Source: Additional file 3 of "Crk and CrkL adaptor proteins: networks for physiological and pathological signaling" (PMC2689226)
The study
The review covers signalling by the Crk adaptor proteins, including work in which Crk I and Crk II are lowered together by siRNA in human tumour cell lines to test what Crk does in cancer cells.

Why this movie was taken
It is one of two movies of the human synovial sarcoma cell line Fuji stimulated with HGF (hepatocyte growth factor), one with control siRNA and one with CRK siRNA. Both files carry the same caption, about Crk knockdown ("Crki") cells. By file order this should be the CRK siRNA movie, but the legend does not match the conditions to the files clearly, so the control condition cannot be ruled out. Single greyscale panel, transmitted light (looks like phase contrast; not stated), no fluorescent marker. The printed clock runs from 00:00 to 20:45, read as hours:minutes; with 250 frames this is about 5 min per frame. When HGF was added relative to the clock is not stated. No scale given.

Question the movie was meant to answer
What shape do the HGF-stimulated cells have, and how do they move over time, when Crk is knocked down?

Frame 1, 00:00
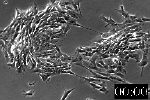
Fuji synovial sarcoma cells start out gathered in two crowded islands, where spindle-shaped cells pack side by side in curving, parallel streams. This arrangement suggests that they adhere to and align with their neighbours. At the island edges, cells extend pointed processes onto open substrate, and thin, taut strands bridge the gap between islands, so the cells are already polarised and well attached. Only a few isolated cells lie outside, spindle-shaped or with several short processes. Brighter patches within the islands are probably thicker, piled-up or rounded cells.

In other work, HGF activates the receptor tyrosine kinase Met, and the scaffold Gab1 becomes phosphorylated. Crk binds such phosphotyrosines through its SH2 domain and, through its SH3 domain, recruits DOCK180, which activates Rac, and C3G, which activates Rap1. Rac drives actin-based lamellipodia, while Rap1 tunes adhesion. HGF can thereby make cells spread, loosen their contacts and scatter.

The experiment asks how much of that response survives when Crk is lowered. If Crk is needed, these islands should stay cohesive, with weak protrusion and little dispersal; extensive scattering would argue for residual Crk, CrkL compensation or the control condition. One frame cannot reveal motility, knockdown or whether HGF has yet acted.

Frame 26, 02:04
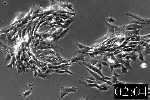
The cells are rearranging and dividing within the islands, with almost no dispersal yet. In the left island, neighbours slide and align into long arcs around an oval gap that opens within the first hour or so and persists, while the bright zone beside the arcs grows more crowded. Actomyosin tension passed through cell contacts probably drives this, with the cells pulling together faster than they spread outward. The upper strand between the islands lets go between 00:24 and 00:29 and draws back into the left island, so that adhesion failed under tension, while the lower bridges hold.

At the left island's lower margin, a cell rounds by 00:49, becomes two-lobed by 01:04–01:09 and flattens by about 01:24, as expected for mitosis. A neighbour rounds by 01:14 and flattens by about 01:54, without resolved daughters. At the right island's edge, a cell with a long tail rounds into a bright sphere by 02:04, probably entering mitosis, though detachment or death is possible.

An isolated spindle cell broadens into an angular, spread shape but barely travels. On the right island's upper edge, one cell draws itself out along a thin process, loses contact by about 01:54 and leaves the view, so single-cell escape can occur.

Two hours may be too early for HGF scattering, and limited dispersal alone does not identify the siRNA condition.

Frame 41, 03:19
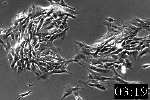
The left island is redistributing its cells rather than scattering them. The long bundle curving around its inner bay breaks up by about 02:54 into shorter, roughly parallel cells, and the dense bright ridge becomes less prominent. Neighbours are probably exchanging contacts and spreading out, easing the earlier crowding. The oval gap is now partly crossed by cells, and the multicellular bridge to the right island thins to a narrow neck but still holds, so the link is probably under tension.

Cell division continues. A cell at the right island's lower margin is round by 02:29, stays so for about half an hour, then lengthens into a two-lobed body by 03:09, as expected for anaphase and cytokinesis. The earlier rounded cell also elongates and survives, making death unlikely, though its division is unresolved.

Below the islands, the spread cell draws into pointed processes and meets an incoming neighbour. Cells therefore remain motile, yet both islands stay cohesive, compatible with reduced Crk but not proof of it.

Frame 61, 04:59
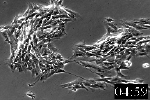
The left island is closing its internal space while the right island loosens into separate streams, so the cells are rearranging collectively rather than scattering. Cells move into the oval gap until it is largely filled by 04:59, and the concave, taut outer margins suggest continued contractile tension. In the right island, bare substrate widens between the main mass and its lower strand, but the cells stay linked end to end. The neck between islands still holds.

The spread cell and its neighbour below are recruited rather than dispersed: between 04:09 and 04:24 their lower anchors release, and the pair draws up and lengthens into line with the lower strand. Adhesion turnover and contact-guided alignment therefore still work.

The two-lobed cell at the right island's margin completes division: two ring-like daughters are visible by 03:29 and flatten by about 03:39. Two neighbours then round in turn, one from about 03:34 until about 04:09, the other by 04:29; the second becomes two-lobed by 04:49, again suiting cytokinesis. The isolated cell to the right, the same one that rounded at 02:04, rounds again by 04:59. A second rounding within three hours makes mitosis less likely than loss of attachment, though it is not excluded. The cells stay cohesive but plainly motile, which does not identify the condition.

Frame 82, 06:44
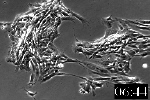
The left island keeps contracting and realigning as a unit, while the right island splits along its streams. The left island's inner margin draws back from the bay and its cells align into steeper parallel bundles. Meanwhile, a pointed group at its upper corner advances onto bare substrate without leaving its neighbours, so protrusion and cohesion coexist. The right island's upper stream releases its contact with the neck between 05:34 and 05:49 and opens a cleft, while its lower cells keep the bridge.

The lower strand's free end loses its extended anchorage and gathers, mostly after 05:49, into a compact cluster with short processes, probably because contractility outpaces adhesion.

The cell that was dividing at the right island's edge flattens by 05:04 into what look like two bodies, probably daughters. A cell inside the left island rounds for roughly half an hour, consistent with mitosis. The isolated round cell, however, stays round and motionless for about 1 h 45 min without visible division, making mitotic arrest, detachment or death more plausible than normal mitosis. Scattering remains limited, but HGF timing and knockdown remain unconfirmed.

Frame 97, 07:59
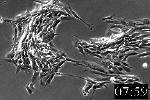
The left island is drawing into straighter, steeper streams while staying connected. Its outer flank becomes a taut edge, consistent with shared contractile tension, and both strands to the right island hold. Cells also make new contacts. Below the left island, a trailing cell extends toward the lone crescent-shaped cell and joins it by about 07:19. On the right island's outer flank, away from the cleft, cells at the edge meet the main stream by 06:59 and enclose a small hole that shrinks by 07:59. The cleft between that stream and the lower bridging cells stays open, so the earlier split has not reversed. Protrusion still works: the lead cell at the left island's upper corner stretches into a long, thin process but keeps its rear contact.

A cell inside the left island is round at 07:34, elongated at 07:49 and no longer bright by 07:59, suggesting a quick division. The isolated sphere remains round after about three hours, too long for an ordinary mitosis.

The cells protrude and re-adhere rather than scatter, but cohesion by itself cannot tell reduced Crk from a weak HGF response or the control condition.

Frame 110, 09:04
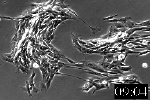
The left island is releasing a few cells at its lower edge while its main body stays cohesive. The island splits into two lobes, and the trailing cell loses visible contact by 09:04, leaving it and its crescent-shaped partner as a separate pair. This is small-scale detachment, probably because tension outlasts a weak contact. The lead cell at the upper corner fans out a small, branched tip after 08:29 while its thin tail still tethers it, so it still makes local protrusions but travels little.

In the right island, cells close the small hole by about 08:44, and the free end tapers into a curved, pointed stream, consistent with contractile alignment. Both inter-island links hold.

Several cells round up, notably in the left island's new notch by 08:44 and below the right stream by 08:54. They are probably entering mitosis, but no division is resolved. The isolated sphere stays round after four hours.

Local detachment slightly weakens the picture of complete cohesion, but broad scattering is still absent, which remains compatible with reduced Crk without proving it.

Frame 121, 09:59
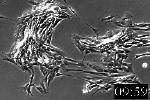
The cells are making contacts faster than they break them, so the islands become more interlinked instead of scattering. The pair that detached below the left island reaches back by 09:59: its upper process regains apparent contact with the lower margin, so that release was temporary. The lead cell's tip turns onto the right island's upper edge, while its body peels away from the left island's flank by about 09:55 and stays extended on a thin rear process that leaves the view. A slender process also descends from the right island's free end to the bridge below. Cells fill spaces along the right island's lower flank, which becomes a smooth concave edge, suggesting shared tension.

Rounded cells in the left notch and below the right stream flatten again, compatible with mitotic exit, though no daughters are resolved. At the right margin, a spindle cell rounds by 09:09, lengthens into a two-lobed body by about 09:34 and is a long spindle by 09:49, which suits mitosis better than brief retraction. The isolated sphere stays round.

Protrusion and re-adhesion clearly persist, and the continued cohesion does not by itself separate reduced Crk from residual signalling or the control condition.

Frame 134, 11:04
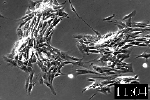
The link between the islands is now failing, as tension in the bridge exceeds its adhesion. The lower bridging strands still span the gap at 10:59, but by 11:04 they have parted and the right-hand cells end in blunt, withdrawn tips. A bright sphere appears at the same time: a cell at the tip of the lower strand's cluster rounds up between 10:49 and 10:59, and by 11:04 it sits across the gap, close to the left island. It lies on the line of the thinnest strand, so a retracting strand probably dragged the loosened cell over, though free drift is possible. The upper link is reduced to a faint thread.

In the left island, a deepening notch separates the lower lobes, and the cells below it narrow into spindles. A flat, spread cell above the right island also narrows by about 10:29. The lead cell's tip merges with the right island's upper edge by 10:44, while its body lags behind on a long process, so it extends better than it travels.

Inside the right island, one cell is round at 11:04, possibly entering mitosis. The older sphere stays round after six hours.

Contacts now break faster than they form between the islands, reversing the earlier trend. Yet this looks like contractile retraction rather than scattering, so it does not settle whether Crk is reduced.

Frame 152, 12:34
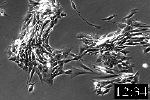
The cells rebuild the link between the islands, so the break at 11:04 was temporary. The sphere beside it loses its bright outline from about 11:29 and by about 11:54 is a spindle joined to the left island, with a process reaching the opposing strand. It was therefore a viable cell that had briefly rounded. Above it, the left island's tip advances along the former faint thread and by 12:34 forms a thick, continuous cord into the right island. Protrusion and renewed adhesion have again outpaced retraction.

Elsewhere, contraction dominates. The lead cell's tip spreads a forked lamella from about 11:29, then releases the right island by 12:09 and ends free, a small lamella on a long tail. The lower right stream's pointed end gathers into a blunt, partly rounded cluster, and a spindle below the left island compacts on its tether.

The round cell inside the right island flattens by 12:04, compatible with mitotic exit, though daughters are unresolved; the isolated sphere persists. Contact turnover without dispersal continues, but it does not identify the siRNA condition.

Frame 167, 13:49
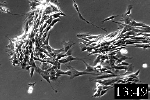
The rebuilt link fails again as the two islands contract on either side of it. The thick cord holds until about 13:09, but by 13:24 its cells have let go of the right island's upper stream, which gathers into a blunt, aligned end. A slender arched process still reaches the lower cells, and the lower bridge survives, so tension has shifted to fewer attachments.

Two cells probably divide. The tethered spindle below the left island rounds by 13:09, leaving a small remnant towards the island, and is elongated by 13:49. A cell on the right island's inner flank is round by 13:24 and broadens into a two-lobed body by 13:49. Both timings suit mitosis, although separated daughters are not yet visible. The older isolated sphere remains unchanged after nearly nine hours.

Protrusion continues: the lead cell sends its thin tip forward again, and the left island's lower edge extends a long process onto open substrate. Neither yields an escaping cell, so extension without effective dispersal still fits reduced Crk but cannot establish it.

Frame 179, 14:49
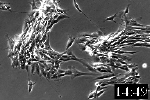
The cells are again making contacts faster than they lose them. The left island's upturned tip joins the right island's upper stream by about 14:29 as an arched cord, but its end cell narrows into a spindle by 14:49 and the far contact looks slight. Below it, the slender arched process thickens and straightens into a taut link by about 14:19, probably as tension recruits more cell body into the gap. In the right island, inner cells reach the free end of the lower strand by 14:29, enclosing a small space. The lead cell's straightened process also regains apparent contact with that island's upper edge.

The two-lobed cell flattens within ten minutes and lengthens into the stream, which fits late mitosis, though I cannot separate two daughters. The cell below the left island stretches into two bodies joined by a narrow neck between about 14:04 and 14:29, then draws together by 14:49. A daughter pair is possible, but the upper body includes the small remnant left earlier, so the division is unconfirmed. Two cells in the right island brighten by 14:29, possibly rounding.

The left island's long lower process thins to a thread without a body following. Protrusion again brings re-adhesion rather than escape, which does not identify the condition.

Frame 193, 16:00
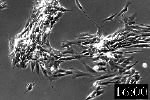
Mitosis and re-adhesion together remodel the link between the islands. The spindle cell at the end of the left island's upturned tip rounds by 14:59, so its narrowing at 14:49 was probably pre-mitotic retraction. It becomes two-lobed by 15:24 and flattens by 15:34, a clear division in plain view. At least one probable daughter then joins the right island's upper stream, restoring a looped contact with the cord below by 15:49. Beneath it, the taut link straightens by about 15:34 into a thick cord reaching the right island's middle, while its older lower branch is left as a thinner process.

Across the gap, a bright cell at the right island's inner edge separates into two round bodies between 14:54 and 15:04, probably another division. Other cells round transiently in both islands, suggesting continued proliferation. Right-island cells largely fill the small enclosed space by 15:49. The lead cell's process thickens and keeps its foothold, but its body barely advances.

Above the right island, two spindles line up end to end and pull clear of it, and the cell below the left island is now isolated. Such small-scale escape beside firm cohesion does not settle whether Crk is reduced.

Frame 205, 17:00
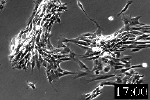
The islands are shifting their tension onto fewer links. The middle cord holds until about 16:30, then thins and lets go of the right island's middle by 17:00, leaving a pointed tip there. The cells on the left island's side stay attached to a spindle running diagonally to the lower strand, while the upturned tip keeps only a slight contact with the upper stream. This is probably contractile rupture followed by rerouting through surviving contacts.

Above the right island, one of the two escaped spindles becomes a bright sphere between 16:30 and 16:40 and stays round. Mitosis is likely, since rounding is rapid, but division is unresolved. A round cell in the right island flattens after 16:40, compatible with mitotic exit. Its neighbour forms a ring-like rim by 16:50, perhaps a curled ruffle or partial rounding.

Protrusion persists: an angular cell broadens at the right island's upper edge, and a spindle lengthens to touch the long-lived sphere. Dispersal remains limited, still compatible with reduced Crk but not diagnostic.

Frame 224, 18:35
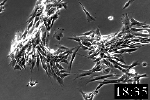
The cells are trading tethered contacts for slightly freer movement, though most stay in the islands. The diagonal spindle releases the lower strand between 17:15 and 17:30, swings upright and reaches the right island's upper stream by about 18:20, so the link is rerouted again. In the bay, a flat cell leaves the left island's tip by about 17:25, clings to the upper stream's point, then stands alone from about 18:20. It is possibly a daughter of the earlier division.

The lead cell finally moves its body: it lets go of the right island after 18:05 and shortens into a free spindle by 18:35, with its body drawn into the old process. Detachment, rather than protrusion, was therefore probably limiting its travel.

A cell at the bay's lower corner rounds by 18:20, possibly for mitosis. The sphere above the right island is still undivided after nearly two hours, weakening a mitosis reading. The long-lived sphere abruptly loses its bright outline between 18:30 and 18:35 and shrinks to a small dark body. After more than 13 hours without division, such a sudden loss of refractility suggests death rather than re-spreading, though no viability marker was used.

Escape is slightly commoner but still sparse, so the condition remains undecided.

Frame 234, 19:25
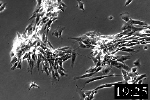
The left island is pulling in on itself, and its links to the right island are failing again. Its waist narrows as cells along the bay draw into thin, curved strands, while the lower lobe withdraws its long points by about 19:10 and gathers into a blunt fringe of parallel cells. The upright spindle loses firm contact with the right island by about 19:15 and hangs shortened from the left tip, with at most a faint thread across. Contractile tension probably again exceeds adhesion.

The freed lead cell first gathers at its lower end, then retracts that end after 19:00 and heads back away from the islands, so it can reverse and travels by rear retraction. Above the right island, a cell spreads a broad lamella, so protrusion persists.

The sphere above the right island shrinks from 18:40 and by 18:45 is a small dark body without its bright outline, about ten minutes after the long-lived sphere did the same. Both probably died; the older remnant leaves its place, probably drifting. By contrast, the bay-corner cell flattens by 19:00, compatible with mitotic exit, and two more cells round in the right island and lower cluster for about 45 minutes before fading, also compatible with mitosis though daughters are unresolved.

Dispersal stays sparse, which does not identify the condition.

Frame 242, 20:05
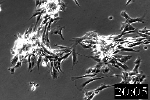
Contraction now dominates in both islands, yet the cells still re-form the link between them. The left island gathers into two dense, bright masses, probably piled-up cells, joined by a waist of a few parallel, taut cells. Its lower fringe thins into separate bundles as cells are drawn inward. The right island's middle compacts too. Between 19:50 and 20:00 its pointed tip regains apparent contact with the left island's tip, so the release at 19:15 was again temporary, and the thread below it looks sturdier.

Spread cells lose their lamellae. The lone bay cell narrows into thin arms by 19:45, and the broad cell above the right island becomes part of a branched, angular group that pulls away from the main stream. This suggests retraction overtaking Rac-type spreading, though Rac was not measured. The freed lead cell moves on until it is almost out of view, so one cell does complete an escape.

A cell at the left island's lower edge rounds by 20:00, possibly entering mitosis; the isolated cell below also partly rounds. The sphere that collapsed above the right island stays a small, dark, motionless body, as expected of a dead cell. Cohesion with sparse escape still does not identify the siRNA condition.

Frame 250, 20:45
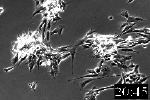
The cells end the movie still re-forming the link between two compact islands. The right island's tip extends down onto the left one, and by 20:40 they form a continuous cord, while the faint thread below is hard to follow. The spindle at this junction draws out a long, thin tail, probably as its body is pulled toward the cord.

Protrusion persists beside contraction: a cell at the left island's lower corner extends outward to a widened tip but stays attached. Below the right island, the ring-rimmed cell comes away from the compacting mass by about 20:20 and remains as a flat disc.

The cell at the left island's lower edge elongates by 20:35 and shows two bright lobes by 20:45, about 45 minutes after rounding, which suits cytokinesis. Division therefore continues while the collapsed sphere above the right island remains a small dark body, probably dead.

Over nearly 21 hours, the cells protrude, divide and exchange contacts, but rarely escape. Crk loss is reported to stop HGF-induced Rac1 activation and markedly reduce Fuji motility (PMC12071665), and these cells stay motile throughout. The companion movie, with different optics, shows islands that are also cohesive but far less mobile. Sparse escape therefore does not show Crk loss, and the control condition cannot be ruled out.

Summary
Fuji cells behave as a contractile, adhesive network: they pull on neighbours through contacts, protrude at free edges, and remake links that tension breaks. At 00:00 they form two broad islands of aligned spindles joined by strands. By 06:44 the left island has filled its internal gap and drawn into steeper bundles, while the right has loosened into streams. From about 11:04 the inter-island link repeatedly fails and re-forms: it parts at 11:04, is rebuilt by 12:34, loses its upper cord by 13:24, reroutes around 17:00, weakens at 19:15 and is continuous again by 20:40. A few cells escape: one leaves the right island by 02:04, and the lead cell frees itself between 18:05 and 18:20. Several cells probably divide, most clearly at 03:09–03:29 and 14:59–15:34. Two isolated spheres collapse at 18:30–18:45. In the last two to three hours contraction dominates, and by 20:45 the islands contain dense, bright, probably multilayered masses joined by thin cords. Actomyosin tension is the likely driver, but neither it nor Crk signalling was measured.

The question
This movie answers the question partly. The cells are mostly spindle-shaped and aligned, with long, thin processes and only occasional broad lamellae. They move mainly by sliding within islands, exchanging contacts and pulling together. The frames at 00:00, 06:44 and 12:34 show streaming with maintained cohesion; 12:34 and 17:00 show the lead cell extending a long process while its body barely advances; 20:45 shows compaction with few free cells. Whether this is the knockdown is doubtful. Crk loss is reported to abolish HGF-induced Rac1 activation and markedly reduce motility in Fuji cells (PMC12071665). The companion movie shows islands that also cohere, but of broader cells that hardly change place over nearly 15 hours. After one hour, the cell pattern here correlates with itself at about 0.40, against 0.67 there, even with this movie smoothed to a comparable or coarser grain. Cohesion therefore does not separate the two, and this is the more motile of the pair, which would suit the control better if they differ in Crk. Different optics, one field each and the shared caption leave the assignment open.

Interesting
First, spread islands become compact masses. Cell-covered area changes little from about 03:00 to 18:00, then falls by roughly an eighth by 20:45. Contractility and cell–cell adhesion may be overtaking substrate adhesion, as in tissue dewetting; crowding or culture decline could also contribute. I am confident of the compaction, not the cause. Traction force microscopy, paxillin imaging and low-dose blebbistatin, with and without Crk re-expression, would test it.

Second, the lead cell keeps a long process for hours, and its body moves only after contact release near 18:05–18:20. Contact release or body translocation, rather than protrusion, may limit travel. My confidence is moderate, from one cell. Tracking many cells with labelled adhesions and Rac and RhoA biosensors would test this.

Third, two isolated spheres stay round without visible division, one from 04:59 and the other from about 16:40, then abruptly shrink to small dark bodies within about ten minutes of each other, at 18:30–18:35 and 18:40–18:45. Death after loss of anchorage or mitotic arrest is likely. The timing, near the start of the late compaction, hints at a shared stress, but two cells cannot show it. Labelled histone with a viability or caspase reporter, compared with control siRNA, would distinguish the causes.

